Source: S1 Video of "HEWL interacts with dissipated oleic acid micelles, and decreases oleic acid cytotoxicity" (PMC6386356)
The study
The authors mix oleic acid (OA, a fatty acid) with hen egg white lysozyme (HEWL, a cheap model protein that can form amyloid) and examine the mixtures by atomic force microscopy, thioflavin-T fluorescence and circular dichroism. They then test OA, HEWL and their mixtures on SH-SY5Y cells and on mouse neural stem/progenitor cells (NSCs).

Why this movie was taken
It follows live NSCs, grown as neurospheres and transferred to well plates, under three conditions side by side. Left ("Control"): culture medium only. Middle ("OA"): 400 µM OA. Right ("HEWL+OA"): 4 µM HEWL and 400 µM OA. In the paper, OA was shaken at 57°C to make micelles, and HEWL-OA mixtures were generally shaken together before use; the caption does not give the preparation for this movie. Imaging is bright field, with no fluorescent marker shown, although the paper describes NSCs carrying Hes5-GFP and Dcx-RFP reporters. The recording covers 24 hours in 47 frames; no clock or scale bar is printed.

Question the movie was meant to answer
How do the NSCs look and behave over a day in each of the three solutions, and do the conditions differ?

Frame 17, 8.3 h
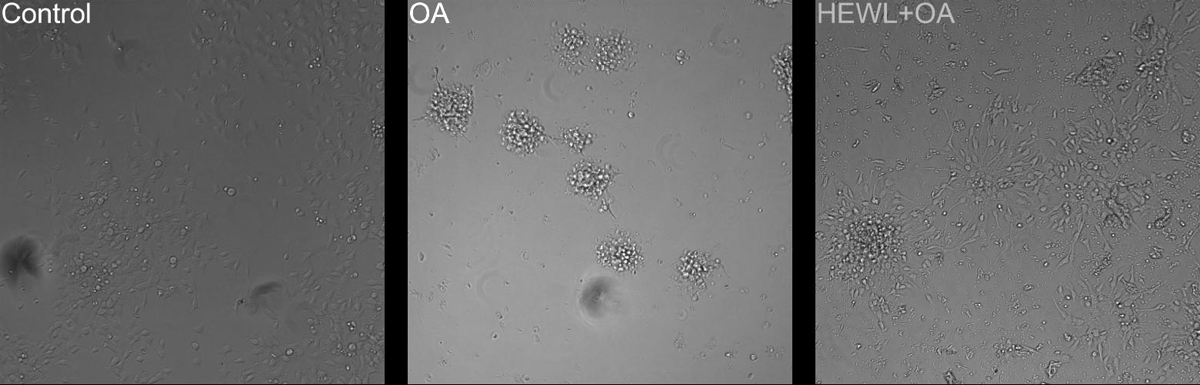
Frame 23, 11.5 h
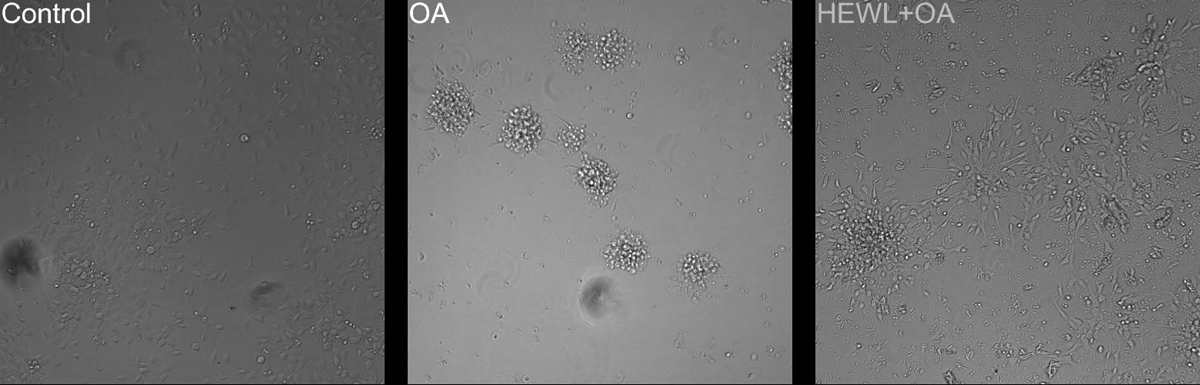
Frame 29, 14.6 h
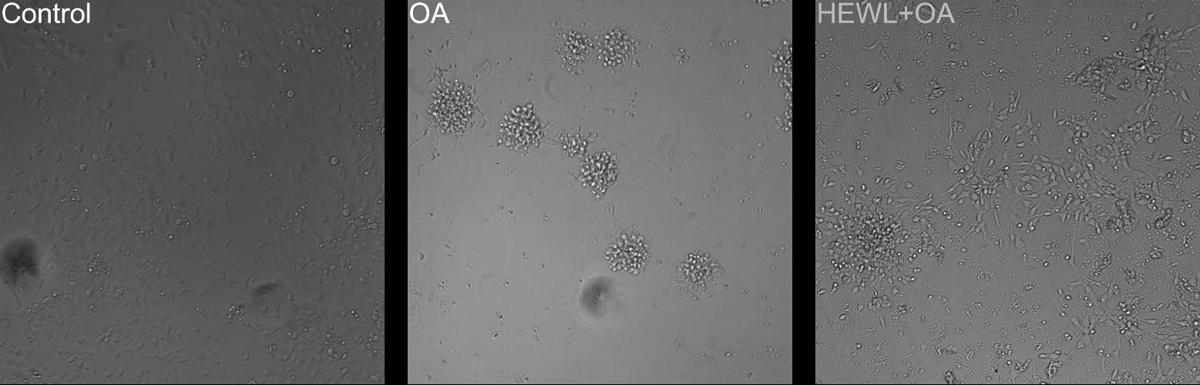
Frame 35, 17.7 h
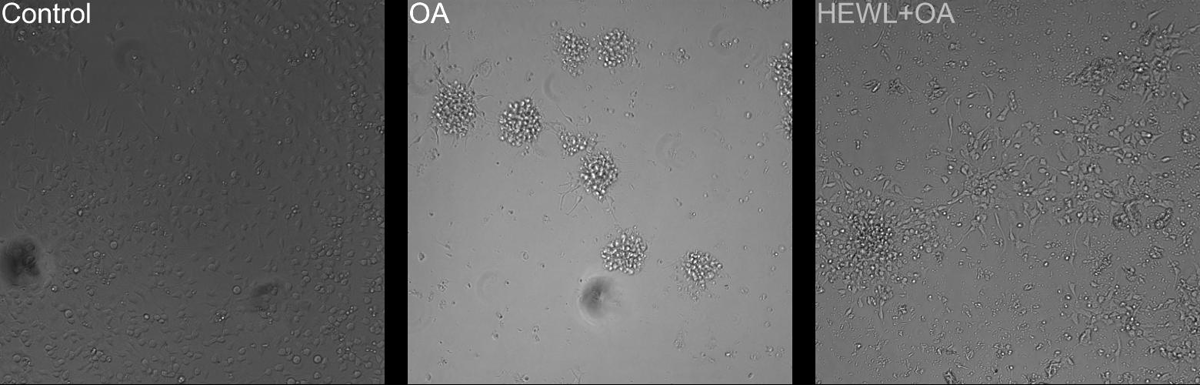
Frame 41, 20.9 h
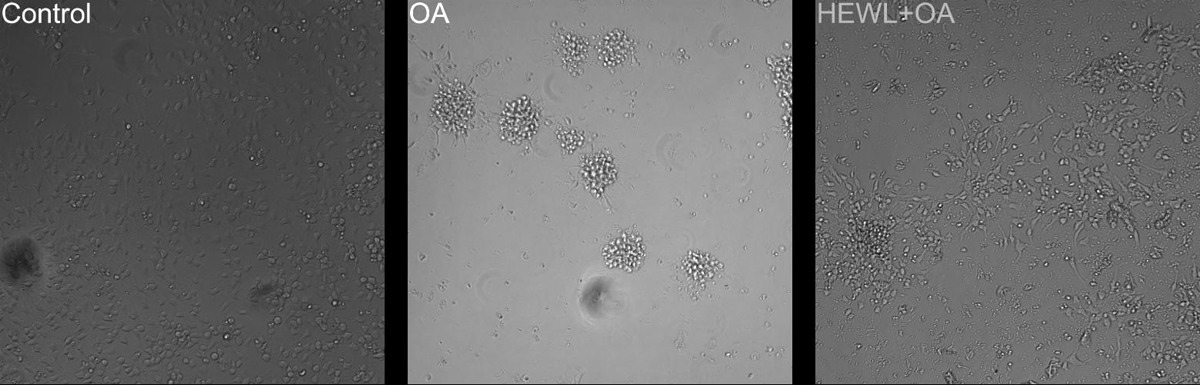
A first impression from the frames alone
Delayed, roughly concurrent return of protrusion and cell exit after hours of retraction in continuous OA. Frames: rims bead up and lose most arms over about 2-9 h. New processes then appear on separate spheres within a few hours of each other (about 10-14 h), and elongated cells stream from the upper-left sphere from about 12 h. Nothing in the caption says the medium was changed. Inference: either survivors adapt (lipid-droplet storage, oxidation, membrane remodelling) or free OA in the well falls as cells, plastic or aggregation take it up. Similar timing on separate spheres favours a cause shared across the well. The simple reading that OA blocks migration misses this biphasic course.

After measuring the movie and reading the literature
Some neurospheres in oleic acid revive, others don't
In one well of neural stem cell spheres given oleic acid at a dose the paper reports as killing about nine cells in ten by 24 hours, three of nine spheres went nearly still and then put out new thin processes and cells, two others stayed partly active, and four lost nearly all activity without lasting recovery.

Untested first: the movie has no measure of free OA, viability, lipid or lineage, and only one well exists. Cause and mechanism are therefore open.

Neural stem cell spheres were filmed for 24 h after one dose of oleic acid (OA). The first reader reported that protrusions were lost over hours and then returned on several spheres together, and favoured a cause shared across the well.

The return is real in a minority. I measured frame-to-frame change in a ring around each of nine spheres, after registration. Three of nine show a trough and rebound: the middle sphere (41 to 8 to 37), the right neighbour (48 to 7 to 22) and a sphere cut by the right border (32 to 6 to 17, fading by the end). Minima are at 6.0, 9.1 and 7.0 h, doubling at 10.7, 12.3 and 9.7 h. Enlarged frames show new thin processes on the first two from about 9.4-11.5 h and free cells later. Two spheres stay partly active, and four fall 87-97% without lasting recovery, one after a brief rise near 13-15 h.

The upper-left sphere, named by the reader, does not fit. It keeps an arm, extends new processes from 5.7 h and has a free cell by 7.3-7.8 h.

The return is also local. The right neighbour regains activity mainly towards adjacent spheres, while its upper side stays quiet; the middle sphere recovers below and to the left, not on the right. Contact with neighbours may thus explain part of the right neighbour's rebound, but not the open side of the middle sphere or the border sphere.

Drift, focus and visible disturbance do not explain the change.

I prefer partial survival with turnover: exposed cells die and a few survivors later leave some spheres. That they come from the interior is inference. Falling free OA could add a shared permissive time, and similar doubling in a distant sphere favours it somewhat, but three spheres cannot test clustering. Active tolerance is untested.

The paper states quick death; WST-1 falls from 6 to 24 h in NSCs and stays near 10% in SH-SY5Y, against any large recovery. Yet its Fig 4B at 24 h, cropped to three of the active spheres, shows processes without comment. The end state is printed; the time course is only in the video. The nearest opened paper reports lipid storage protecting chondrocytes from oleate, not this sequence. Survivors of a roughly 90% lethal dose resuming outgrowth are unsurprising, so interest is modest, but the wording that the cells died needs qualifying.

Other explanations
1. Free OA falls (albumin, plastic, uptake, aggregation) and permits regrowth, about 23% as main cause. For: a single dose; EDGE is far from MID and RN yet doubles at a similar time; B27 in the medium carries albumin (established knowledge). Against: four spheres in the same liquid do not recover; UL extends from about 6 h; sectors of one sphere differ. Not measured. It could combine with partial survival.
2. Active adaptation of survivors (lipid storage, oxidation), about 12%. For: oleate storage protects chondrocytes (PMC6033867). Against: no lipid dye or inhibitor here, so untested.
3. Supply from or contact with neighbours, about 8%. For: RN's largest rebound faces the small sphere, its left one faces UL, and its upper side stays quiet. Against: MID recovers on its open left-below side and EDGE is not in the chain. For RN alone this rival is not excluded.
4. Undocumented medium change or disturbance, about 2%: debris stays in place.
5. Focus, drift or display artefact, about 3%: survives registration; empty patches get quieter; cells move visibly. EDGE is most exposed because cells drift into view.

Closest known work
Nearest opened: PMC6033867 (passages): chondrocytes resist oleate toxicity through lipid-droplet storage. Same: surviving oleate as an idea. Differs: other cell type, BSA-bound oleate, no live retraction and regrowth, and the protective proteins are not upregulated.
PMC6386356 (source, opened): same movie and a 24 h still showing processes; no time course.
PMC8468319 (passages): HepG2, oleate; no loss at 8 h, 52% viability at 500 µM at 24 h. Differs: later toxicity, no motility.
PMC3050841 (passages): HAMLET (alpha-lactalbumin with oleic acid) rounds and detaches tumour cells, and detachment alone did not raise death over 22 h. Differs: protein complex; no re-spreading in the passages read.
PMC10605382 (passages): radiation on single neurospheres; no OA, no time-lapse regrowth found.
PMC9294382 and PMC5363614: abstracts only.
Left as new: the time course of loss followed by renewed outgrowth in 3 of 9 NSC spheres in unremoved OA. Ten searches did not find it; they match titles and abstracts only.

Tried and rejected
Ridge-skeleton process length missed visible thin processes and counted debris, so not used. Frame-to-frame decorrelation inside each sphere falls in all spheres, including UL which has live emigrants; it neither supports nor separates living from dead spheres. A well-wide minimum and recovery: rejected, 4 of 9 do not recover. A whole-rim recovery in RN and MID: rejected by the sector test, which was added in this revision. My earlier statement that all reviving spheres form one adjacent chain was wrong: EDGE revives and is outside it. My earlier count of four reviving spheres was too generous: UL and small do not double. Medium change, focus or drift near 10 h: no evidence. The control and HEWL+OA wells differ in density and focus and were not used as quantitative comparisons.

